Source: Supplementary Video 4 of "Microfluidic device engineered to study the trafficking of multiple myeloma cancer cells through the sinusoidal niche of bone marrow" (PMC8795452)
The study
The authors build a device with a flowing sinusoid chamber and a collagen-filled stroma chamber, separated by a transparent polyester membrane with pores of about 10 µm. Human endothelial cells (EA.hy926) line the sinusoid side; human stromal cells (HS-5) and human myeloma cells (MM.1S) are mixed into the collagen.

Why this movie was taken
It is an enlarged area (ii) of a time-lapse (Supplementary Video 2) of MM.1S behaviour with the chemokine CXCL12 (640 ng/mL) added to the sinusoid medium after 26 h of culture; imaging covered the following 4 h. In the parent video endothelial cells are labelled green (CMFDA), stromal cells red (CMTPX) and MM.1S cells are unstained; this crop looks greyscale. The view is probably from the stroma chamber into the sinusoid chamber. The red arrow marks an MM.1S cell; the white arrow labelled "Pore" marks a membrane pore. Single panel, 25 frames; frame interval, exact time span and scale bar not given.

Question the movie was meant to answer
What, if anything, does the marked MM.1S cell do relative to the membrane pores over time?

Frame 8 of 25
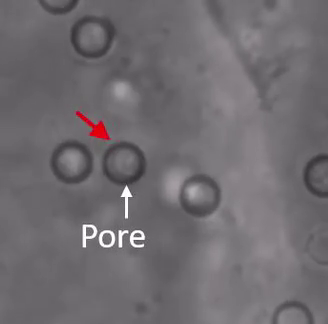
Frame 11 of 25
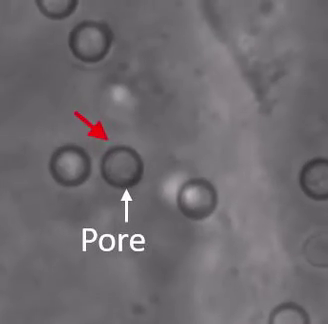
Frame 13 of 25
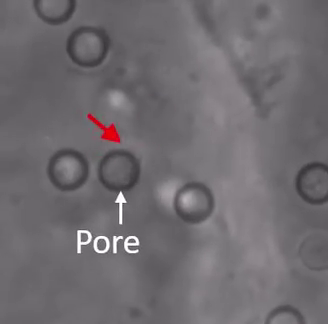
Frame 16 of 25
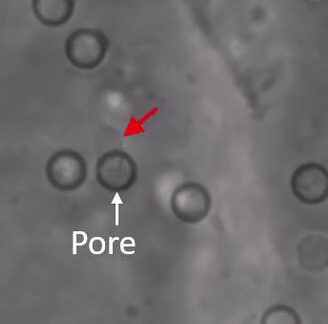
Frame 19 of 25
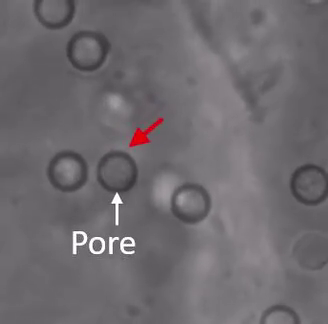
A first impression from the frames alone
An oblique contour forms on the far wall before the lobe emerges, then lies nearer the centre. Seen: a short oblique contour appears inside the pore in frame 12, is absent in 13, and returns in 14. The first outside patch is seen only in frame 15. In 15-17 the inner contour lies nearer the pore centre while material sits outside the opposite rim. Inference: the cell's trailing margin may peel from the far wall before the body shifts out, with a failed attempt at frame 12. That would suggest wall detachment, not only protrusion force, gates reversal. Frame 1 also has an oblique boundary when a body lies outside, so the contour may mark a straddling cell or an interface between two cells sharing the pore.

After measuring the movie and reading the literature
Line inside pore marks cell shifting, not peeling
In one myeloma cell lodged in a membrane pore, a faint dark line appears inside the pore 30 minutes before part of the cell shows outside, but a second view of the same cell shows it already shifting in that same frame, so the line is not evidence that release from the wall comes first.

Stated first: the peeling idea needs wall contact, outlines from dyes and faster z-stacks, none of which exist here. What follows concerns one cell.

A myeloma cell enters a 10 µm membrane pore, stays about two hours, and then part of it re-emerges beside the rim for three frames. The first reader saw a line inside the pore opposite the emerging part, and asked whether the cell peels off the wall before backing out.

The line is real. In rim-centred coordinates its contrast is -9.1, -0.3, -6.5, -5.0, -2.8 and -6.9 in frames 12-17, against +0.3 to -3.3 in the 20 frames without it. Four of the five reported frames stand out; frame 16 does so only by eye. Neighbouring pores are stable, so focus, drift or compression are poor explanations.

The parent movie shows the same cell at another focus, 10 min per frame. Its dark body is displaced toward the emergence side in frame 12, mostly back in 13, displaced in 14, furthest in 15-17 and back in 18. All five contour frames are displaced. Frames 12 and 14 survive a mask removing the drawn arrows. The body thus moves in the same frame as the first line, and the line's lead over the visible patch belongs to one focal plane.

Evidence against a simple match: frame 13 keeps some displacement without a line, frame 16 is displaced with a weak one, and the arrow-masked measure correlates weakly with the line over all frames (rho 0.27-0.43) because it clips the emerged cap.

Video 5 offers a second cell. No strong contour precedes its lobe; both appear at frame 17, and strong edges recur at 19-23, although frames 18, 24 and 25 have a lobe with little contour. Video 3 has an outside rim change with no earlier contour. Contour-first therefore occurs in 0 of 2 other events.

My reading, at about 65%, is that the line is an edge of the displaced or tilted cell. An unrelated internal fold or nuclear edge is the main rival, and two cells in one pore cannot be excluded. Frame 12 looks like a brief partial shift. Whether it is active is untested, since medium was replenished every 10 min.

The paper does not describe any of this. Rear release and nuclear recoil in pores are the nearest known result. What is new is a descriptive detail of one unlabelled cell.

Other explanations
1. Wall peeling that gates reversal: about 7%. For: the line lies opposite the later lobe, and precedes the visible patch in this plane (1 of 1 here). Against: the body is already displaced in the first contour frame; contour before lobe in 0 of 2 other events. Not excluded below 10 min.

2. Internal rearrangement (nucleus, fold, organelle) not tied to emergence: about 17%. For: textures in f3, 8 and 9 without a lobe; displacement without a line in f13; weak rank correlation. Against: all 5 contour frames coincide with displacement in the other plane.

3. Interface of two cells sharing the pore: about 7%. For: in parent f1 a dark mass lies at the pore as well as the marked cell. Against: no two separable bodies are seen later. Untested without dyes.

4. Compression, focus or drift artefact: about 4%. Against: neighbouring pores are stable, and a separately encoded movie at another focus changes in the same frames.

A separate question is what moved the cell. Medium was replenished every 10 min, so a passive nudge is possible and untested.

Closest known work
All opened papers were read by keyword passages only.

Nearest: PMC6627020 (opened), fibrosarcoma cells in confining pores with a rear-release and nuclear-recoil phase. Same: rear release in a pore. Differs: forward migration and nuclear labels; it leaves the link to rear detachment for later testing.

PMC7552489 (opened): breast cancer cells live-imaged in 8 µm membrane pores, nucleus centred over the pore. Same geometry; no reversal or interior line in the passages read.

PMC10431918 (opened): neutrophil uropod detachment limits exit from the vessel wall. Same idea, other cell and substrate, with molecular evidence.

PMC8331046 (opened): breast cancer cells enter and exit endothelial networks; no synthetic pore.

PMC6051341 (opened): monocyte protrusions in transmigration; no matching contour.

PMC6863396 (not opened, search hit): rear retraction in matrix.

Left as new: only the descriptive detail that 1 unlabelled myeloma cell shows a brief sideways shift, with an interior edge, before partly re-emerging.

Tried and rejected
- General interior SD and minimum: dominated by the rim and did not isolate the contour; replaced by the sector band-pass.
- First parent registration: locked onto fixed positions in late frames; replaced by landmark tracking, which still drifts in x, so only y is relied on.
- Fixed-mask centroid over all frames: clips the f15-17 cap and gives a weak correlation; kept only as a check on f12 and f14.
- Contour-first order in Videos 3 and 5: not found. My first reading, that the Video 5 contour follows its lobe, was also wrong: the two appear together at f17.
- Second-plane view of the Video 5 cell in the parent: overlay labels and a bright neighbour prevent a useful measurement, so the simultaneity test in two planes rests on 1 cell.
- Nine literature searches: no match for the exact sequence.

